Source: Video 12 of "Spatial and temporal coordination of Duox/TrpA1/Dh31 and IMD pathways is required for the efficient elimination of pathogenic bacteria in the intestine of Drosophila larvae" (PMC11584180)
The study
The authors feed third-instar (L3) Drosophila larvae food mixed with GFP-producing bacteria, then film the intact, translucent animals to follow the bacteria in the gut. They compare bacterial species and host mutants.

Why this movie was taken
It is one of a set testing larvae with defects in the IMD immune pathway, which controls production of antimicrobial peptides. This single larva is a PGRP-LC mutant, lacking normal function of a receptor for bacterial peptidoglycan. It was fed for 1 h with yeast plus Bacillus thuringiensis-GFP (Bt, an opportunistic bacterium; the strain lacks Cry toxin plasmids), then placed on a glass slide in a wet chamber without food. Green is the GFP channel, reporting the bacteria. One panel, whole larva, macroscope, one image every 5 min for about 12 h. The red printed clock runs from about -11 h 40 min to +20 min; its zero is not explained. No scale bar or orientation label.

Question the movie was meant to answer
Where in the larva is the bacterial fluorescence, and do its position and brightness, or the larva itself, change over the recording?

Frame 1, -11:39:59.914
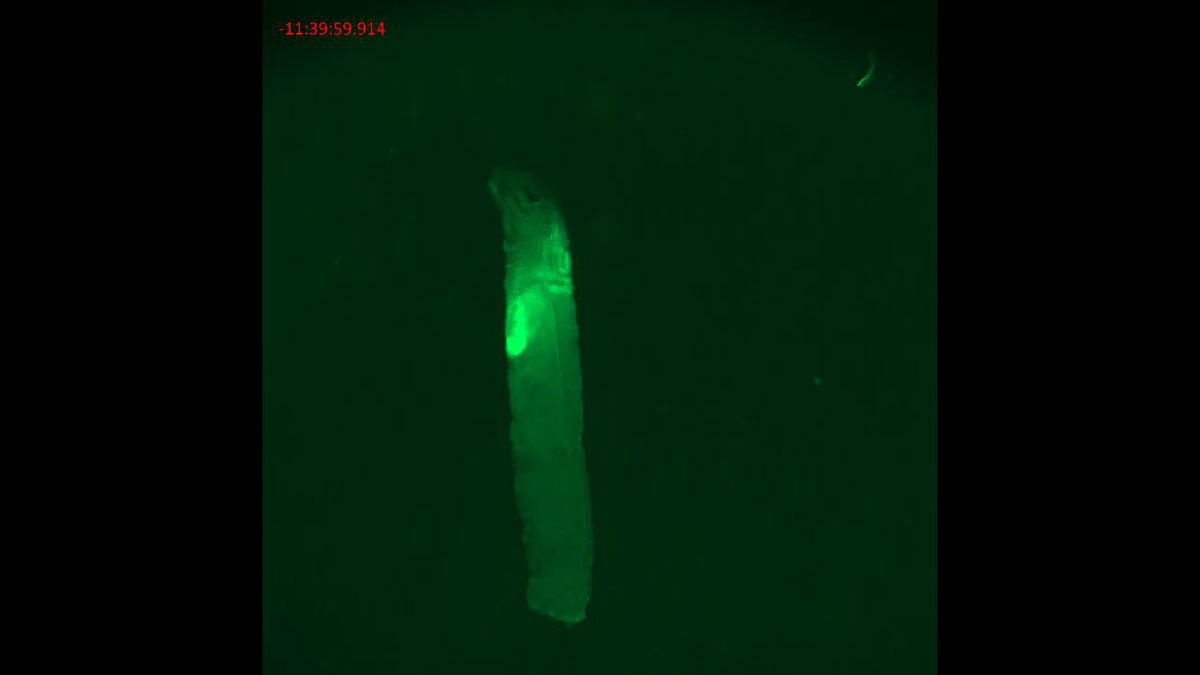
The system is a living larva's gut and the bacteria it has swallowed. Food passes from the mouth through the foregut and proventriculus into the midgut, a muscle-wrapped epithelial tube in which enterocytes secrete enzymes and absorb nutrients. Peristalsis then carries the contents through an acidic middle region to the posterior midgut and hindgut. In other work, gut cells oppose ingested microbes with reactive oxygen species, muscle contractions and antimicrobial peptides. PGRP-LC senses DAP-type peptidoglycan, which Bacillus carries, and signals through IMD to the NF-κB factor Relish, switching on peptide genes. This mutant lacks that receptor's input, though other sensors, such as PGRP-LE, may remain. The experiment asks whether its gut can still confine or clear Bt, and whether the larva survives.

At the start, Bt-GFP is concentrated in the front third to half of the body, taking the tapered end with the dark, probable mouthparts as the head. The brightest, compact mass is probably packed in the anterior midgut lumen. Weaker folded signal nearer the head may be other gut loops or caeca. The posterior body shows only a faint, even glow, probably largely autofluorescence, so there is no clear sign of bacteria in the hind gut or spread through the body cavity. One frame cannot show whether the mass is held there or in transit.

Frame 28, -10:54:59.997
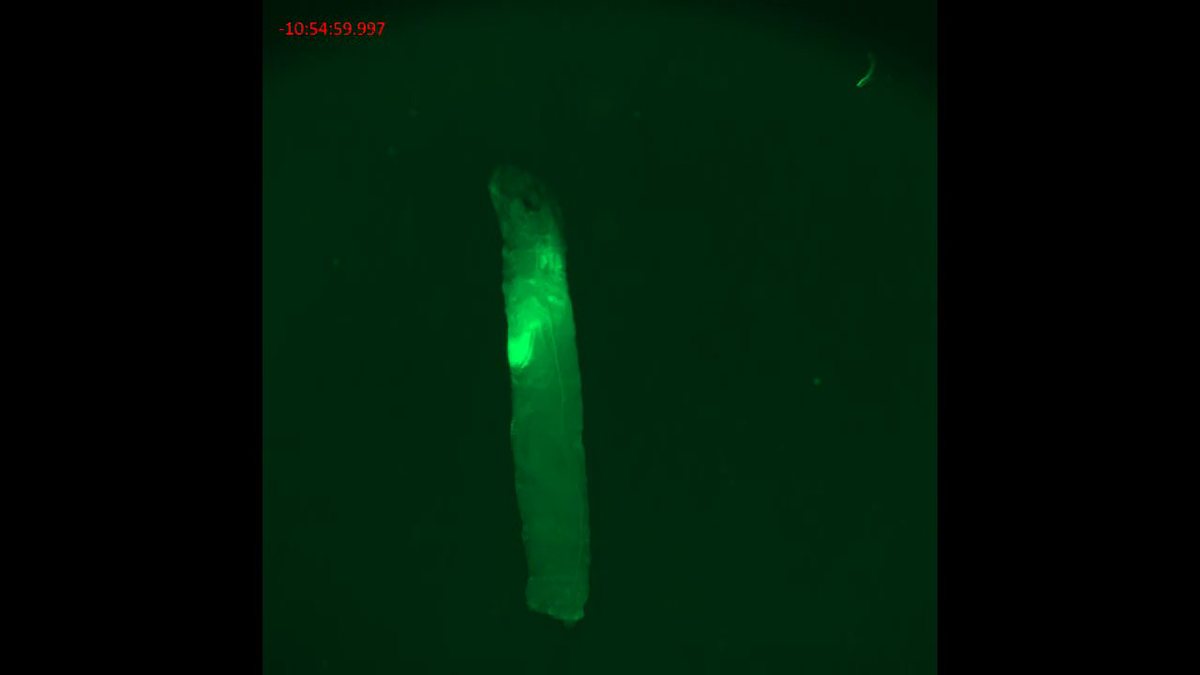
The gut is working on its contents without moving them far. Over 45 minutes the Bt-filled part of the probable anterior midgut keeps changing shape: its brightest region shortens into a compact plug at the posterior end, then broadens again, while dimmer signal stretches forward from it. The body outline barely moves, so visceral muscle contraction, squeezing and mixing the lumen, is the likeliest cause, although a rolling gut loop could look similar.

The plug's posterior edge has moved back by only a few percent of body length, and no distinct bacterial mass has appeared behind it. Feeding larvae usually pass food along quickly, so this is a hint of retention; but with no new food pushing from the mouth, transit may simply be slow. The folded loops nearer the head have shifted and partly dimmed, probably through redistribution or a change in depth. The even posterior glow is slightly stronger, which could be scattered light or autofluorescence and is not evidence that bacteria have escaped.

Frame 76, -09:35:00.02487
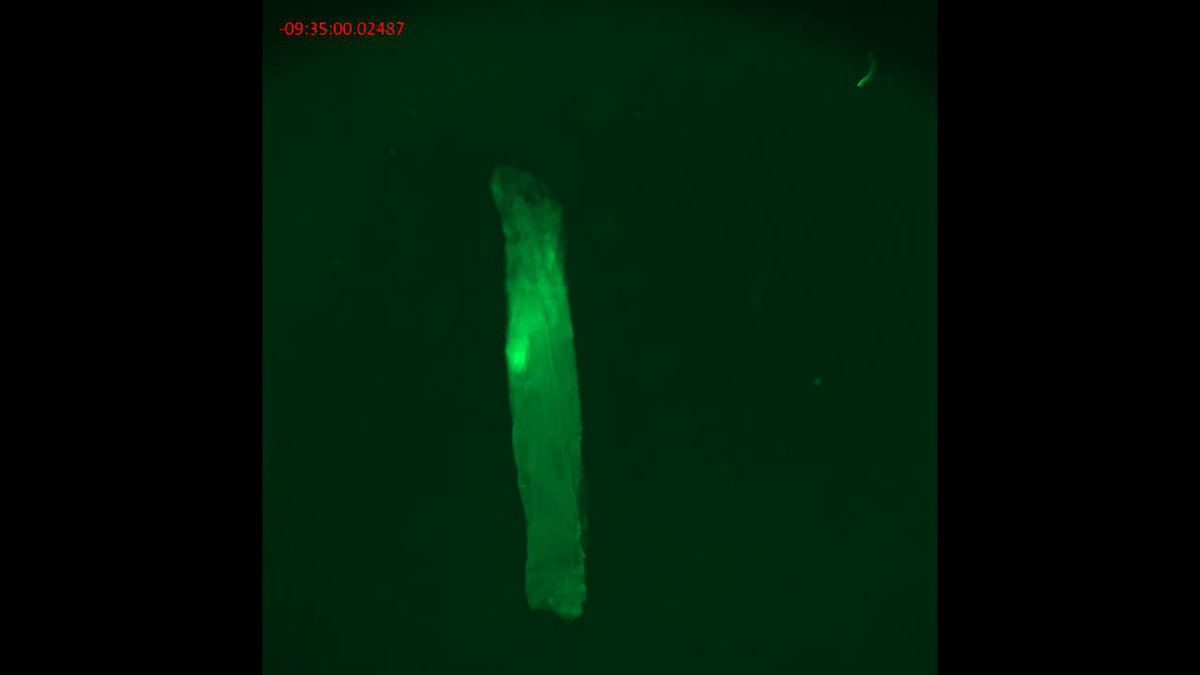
The gut stops working on its contents during this interval, while Bt stays held in the front half. The Bt-filled part of the probable anterior midgut still changes shape between images until about -10:20, then becomes fixed. The folded loops and mouthparts nearer the head keep shifting until about -9:40. Gut and head muscles were therefore probably active at first and failing by the end.

The plug's posterior edge moves only about 1% of body length, and no bolus appears farther back, so Bt was held even while the gut was still moving. In other work, the junction between the anterior and acidic midgut narrows like a valve (PMC2933646), which could be the barrier. Once movement stops, the plug begins to dim and the loops blur into a haze.

The even glow behind the plug rises by about a quarter, but mostly before -10:15, while the plug is still bright. It therefore need not be GFP lost from the plug; scatter and autofluorescence remain possible. The rear flank narrows by about 15% and becomes uneven, suggesting lost turgor. The larva may be moribund or already dead, although loss of movement alone cannot prove it.

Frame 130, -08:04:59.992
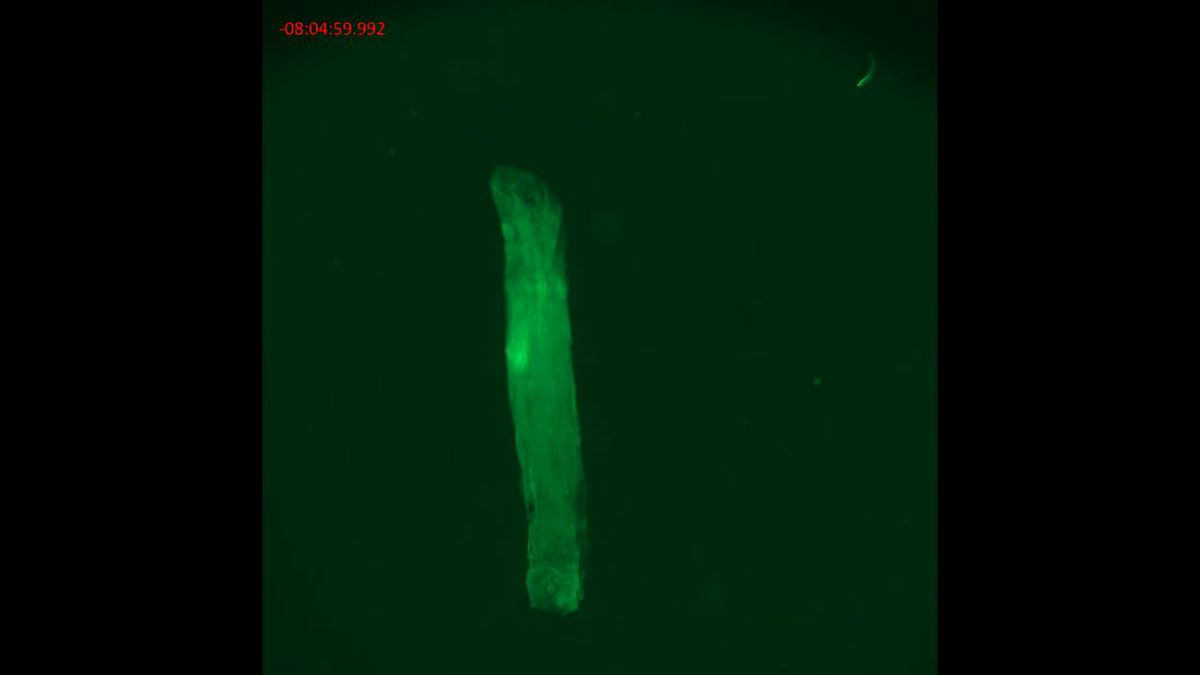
The Bt signal is losing contrast in place without being carried along the gut. Over 90 minutes the plug in the probable anterior midgut fades steadily, and the small bright spot ahead of it disappears. The middle of the body hardly gains, by only about 3% above background, and has levelled off by the end; the head brightens more, by over a third. The summed signal of the whole larva falls only slightly, so some GFP probably spread locally, including forward, from lysed bacteria or through a weakened gut wall. Rising tissue autofluorescence could also explain the head's gain. Peristalsis should displace a recognisable bolus, and none is seen.

From about -8:50 the tail begins a slow gain of its own, far from the plug. It is too small and diffuse to call Bt growth.

No gut or head movement returns. The rear flank pulls inward, a dark gap opens there, and a crease sharpens near the tail, probably from lost haemolymph pressure or tissue collapse. This strengthens the case for death, so the plug's fixed position can no longer be credited to active retention by a living gut.

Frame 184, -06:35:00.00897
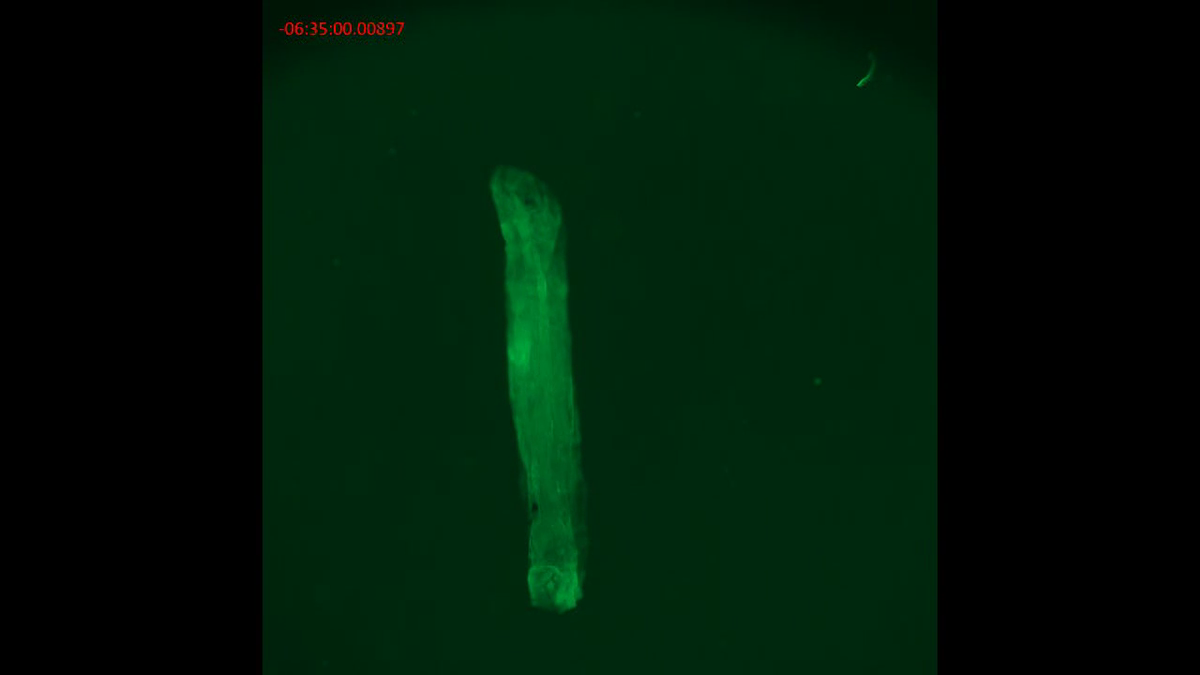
The remaining Bt signal at the front is now being lost. Over these 90 minutes the plug in the probable anterior midgut fades gradually without moving, until it is only modestly brighter than its surroundings. The middle of the body dims too, by about a tenth, and the summed signal of the larva falls by about 14%, so spreading alone cannot account for the fading. GFP is probably also being destroyed or quenched, for instance by proteases in dying tissue, by acidification or by bleaching from repeated exposure. Lysis of Bt could feed this loss, but GFP brightness cannot count living bacteria, and cells short of oxygen could survive without forming new fluorophore.

The tail goes the opposite way: it gains about a quarter above background, steadily, while the segment ahead of it stays nearly level. Compacting, autofluorescent tissue could produce this, but so could GFP or Bt collecting there; the signal alone cannot separate them.

The larva keeps its posture while its rear narrows slightly and lengthwise strands, probably body-wall muscle or tracheae, stand out more, which fits slow collapse of a dead animal.

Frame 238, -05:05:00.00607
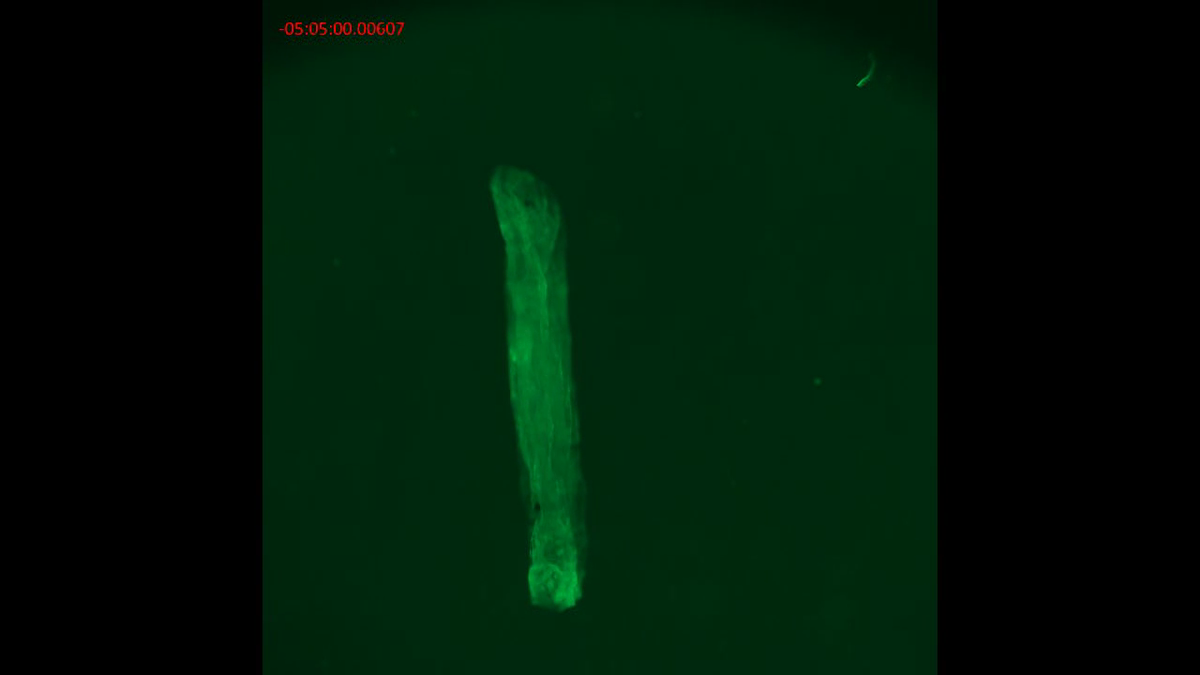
The probable carcass is losing its last gut-localised Bt signal at the front while a second source of fluorescence extends forward from the tail. Over these 90 minutes the plug in the probable anterior midgut fades in place to a faint patch with a small bright point at the body edge. The middle of the body also dims slightly, which supports net loss of GFP there, by breakdown, quenching or bleaching.

The rear behaves differently. The tail gains another quarter above background. The segment just ahead of it, level until about -6:30, now rises by about 30% and becomes speckled, and the narrow region in front of that begins to follow by the end. Bleaching or lost GFP cannot produce this. Shrinking, autofluorescent cuticle and fat may contribute, because lengthwise strands and a forked crease behind the head sharpen at the same time. But a tail-to-front sequence is also what a Bt population spreading through dead tissue would give, so growth has to stay on the list. The larva still shows no movement.

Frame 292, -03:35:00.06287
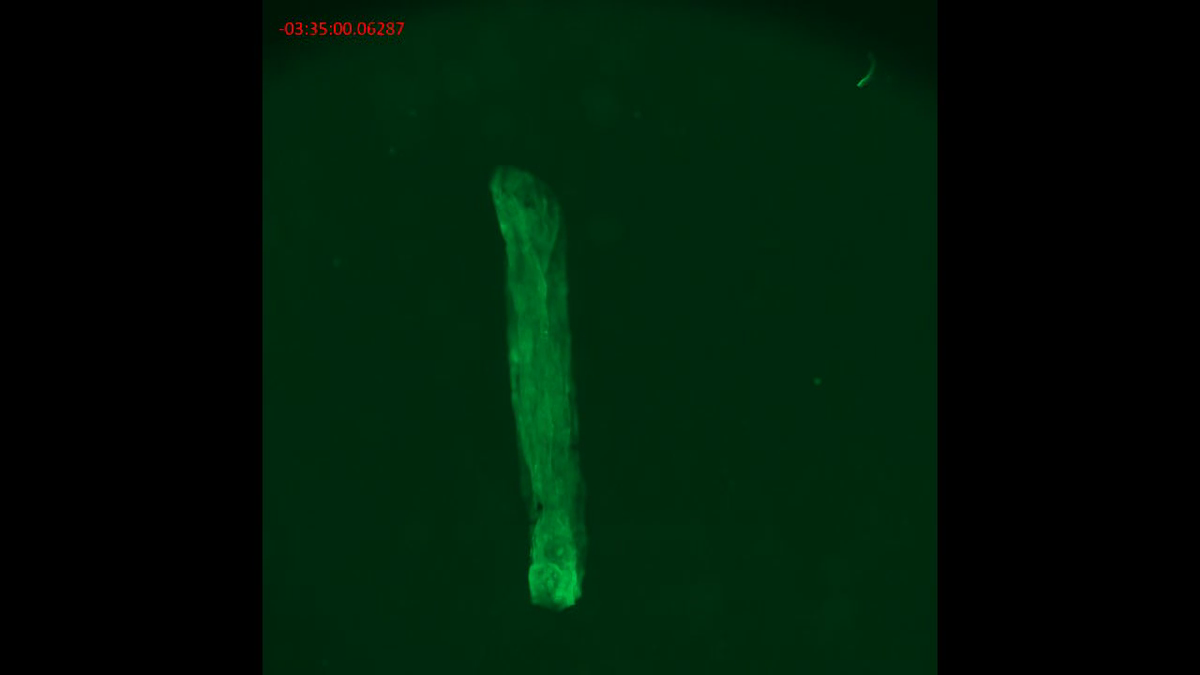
The rear of the probable carcass keeps gaining fluorescence while the Bt signal almost disappears from the front. Over these 90 minutes the plug in the probable anterior midgut fades from a weak patch to little more than the surrounding glow, without moving, so GFP loss there continues but more slowly.

The tail gains nearly a fifth above background. The segment ahead of it gains almost 30%, and the region in front of that more than a fifth. These gains now exceed what the front loses, so the larva's summed signal stops falling and turns upward. Redistribution of GFP already in view cannot account for that. New GFP from growing Bt would, and so would rising autofluorescence of compacting tissue.

A narrow dark gap opens lengthwise along the flank behind the old plug, and the strands beside it sharpen, as expected if the body wall separates from shrunken organs. A pinpoint signal appears beside the central strand and stays put without enlarging; it could be a small Bt cluster or refractile debris. No movement returns.

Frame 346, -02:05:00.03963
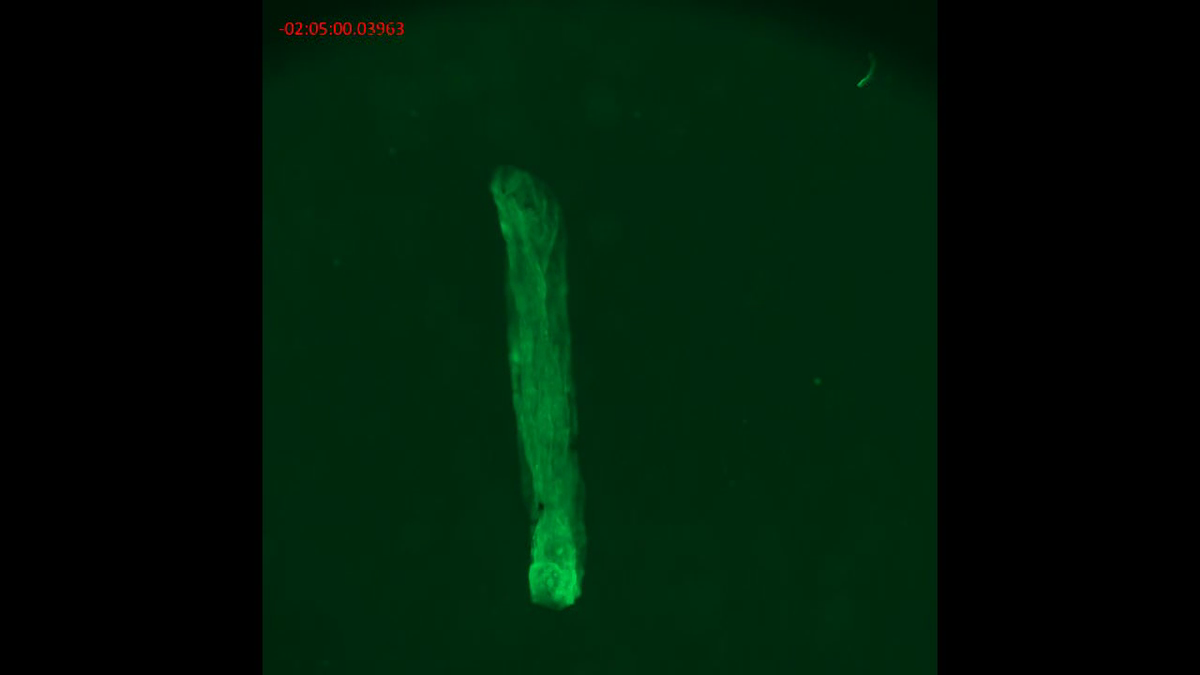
The probable carcass is still changing in fluorescence although it no longer moves: the rear source strengthens and reaches farther forward. Over these 90 minutes the segment ahead of the tail and the region in front of it each gain a bit over a quarter above background, and the middle of the body, which had been dim, rises by about an eighth. The tail itself gains less and levels at the end. So the area of fastest gain has moved forward from the tail, which fits a Bt population or its released GFP spreading through dead tissue better than a fixed patch of compacted cuticle, although progressive decay could raise autofluorescence in the same order.

The last weak patch at the old plug site dims slightly, leaving a small spot at the body edge, and the pinpoint beside the central strand also fades, so neither is a growing cluster. The body wall is probably still settling: lengthwise strands and head folds sharpen a little, and a small notch on the flank ahead of the tail becomes clearer, while posture and length hold.

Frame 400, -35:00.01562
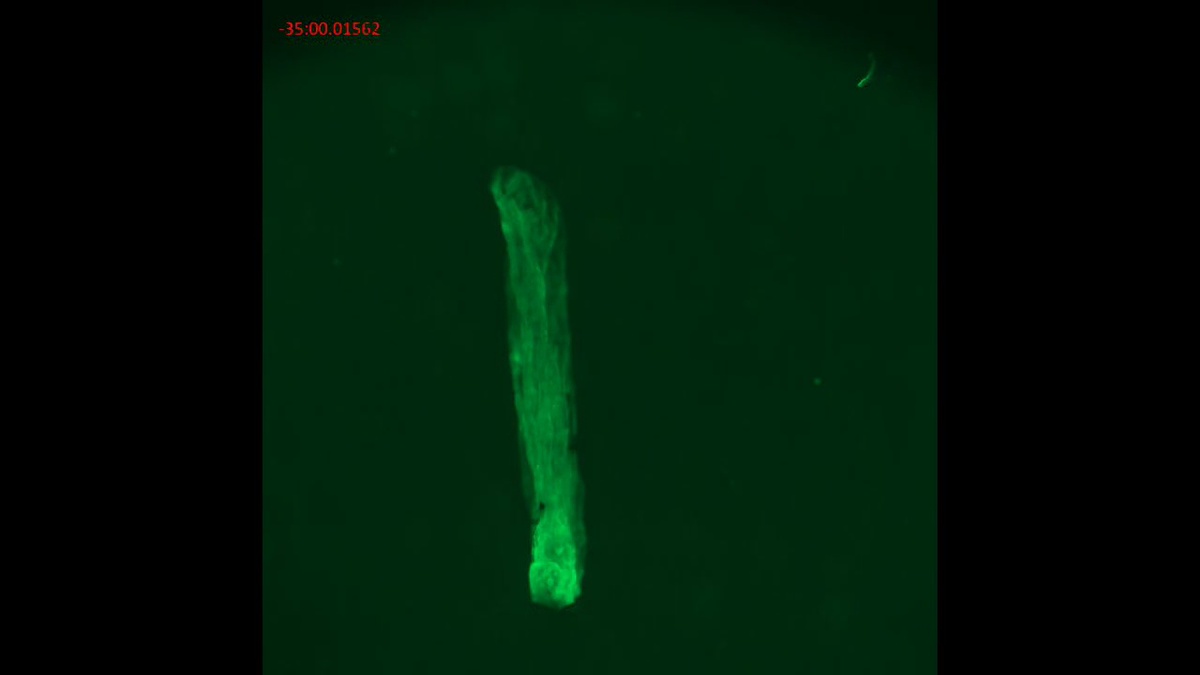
The carcass's shape is nearly settled, but its rear fluorescence keeps climbing and extending forward. Over these 90 minutes the tail hardly gains, while the segment ahead of it rises by nearly a fifth above background, the region in front of that by a quarter, and the middle of the body by about a tenth. The old plug site dims slightly, and no Bt-filled mass reappears in the front gut. Because the front fades as the rear gains, a general drift in illumination is unlikely. Bt growing in dead tissue is a strong candidate; Bt is known to survive in insect cadavers (PMC8549738). Autofluorescence from decay is the main alternative.

The small spot at the body edge persists without growing, so it could be a residue of Bt-GFP or simply autofluorescent tissue. The strands, flank gaps and head posture hold. A wet chamber should limit evaporation, so haemolymph leakage and self-digestion of tissue could explain the shrinkage as well as drying.

This long stillness fits death early in the recording, but does not show that Bt or the PGRP-LC defect caused it. Starvation, handling or low oxygen could contribute.

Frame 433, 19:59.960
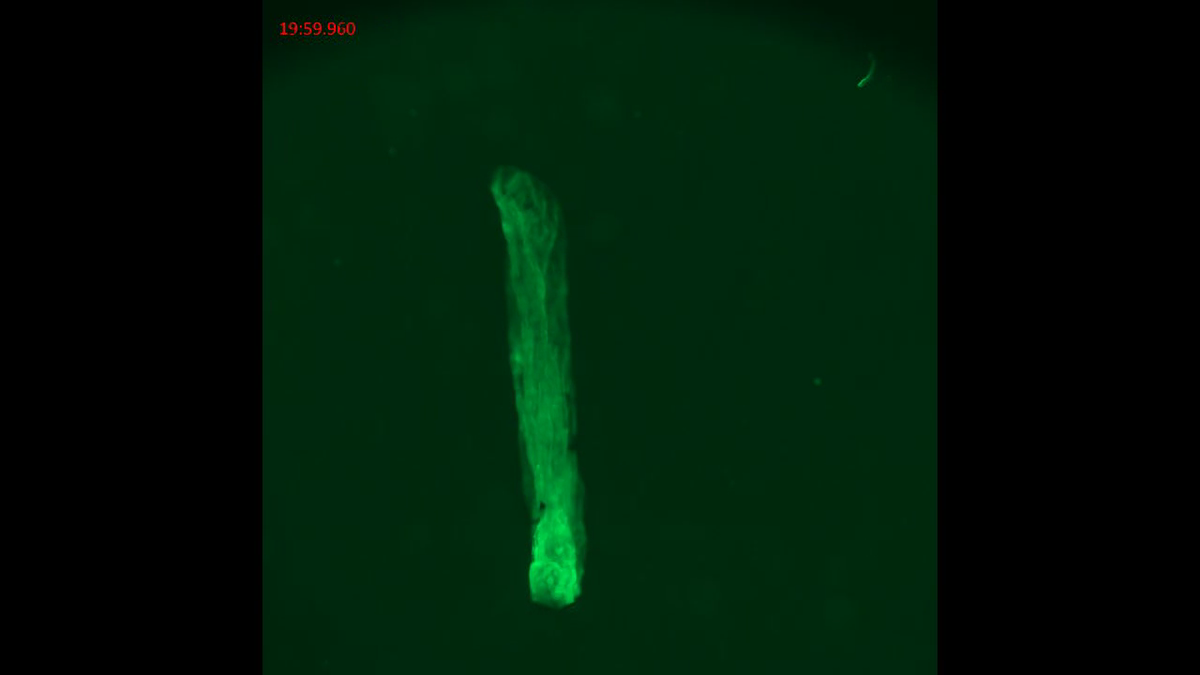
The rear fluorescence is still rising when the recording ends, although the body no longer moves. In these last 55 minutes the segment ahead of the tail gains about 12% above background, the region in front of it 18% and the middle of the body 14%, and the gain there is faster than before. The tail adds little, and the front stays level, so this is local rather than a change in illumination. The carcass holds its posture, and the small spot at the body edge stays put. The printed clock passes zero with no event in the larva, so zero is probably a timing reference.

Over the whole recording, Bt-GFP began packed in the probable anterior midgut, stayed there while the gut still moved, and faded in place once movement had stopped, without a bolus ever reaching the hindgut. A second signal then rose at the tail and extended forward, bringing the larva's summed signal back to about its starting level. Bt multiplying in the dead tissue is probably part of this, with autofluorescence adding to it, especially at the tail; neither is proved. The fading cannot be read as immune clearance, because the larva was probably dead for most of it.

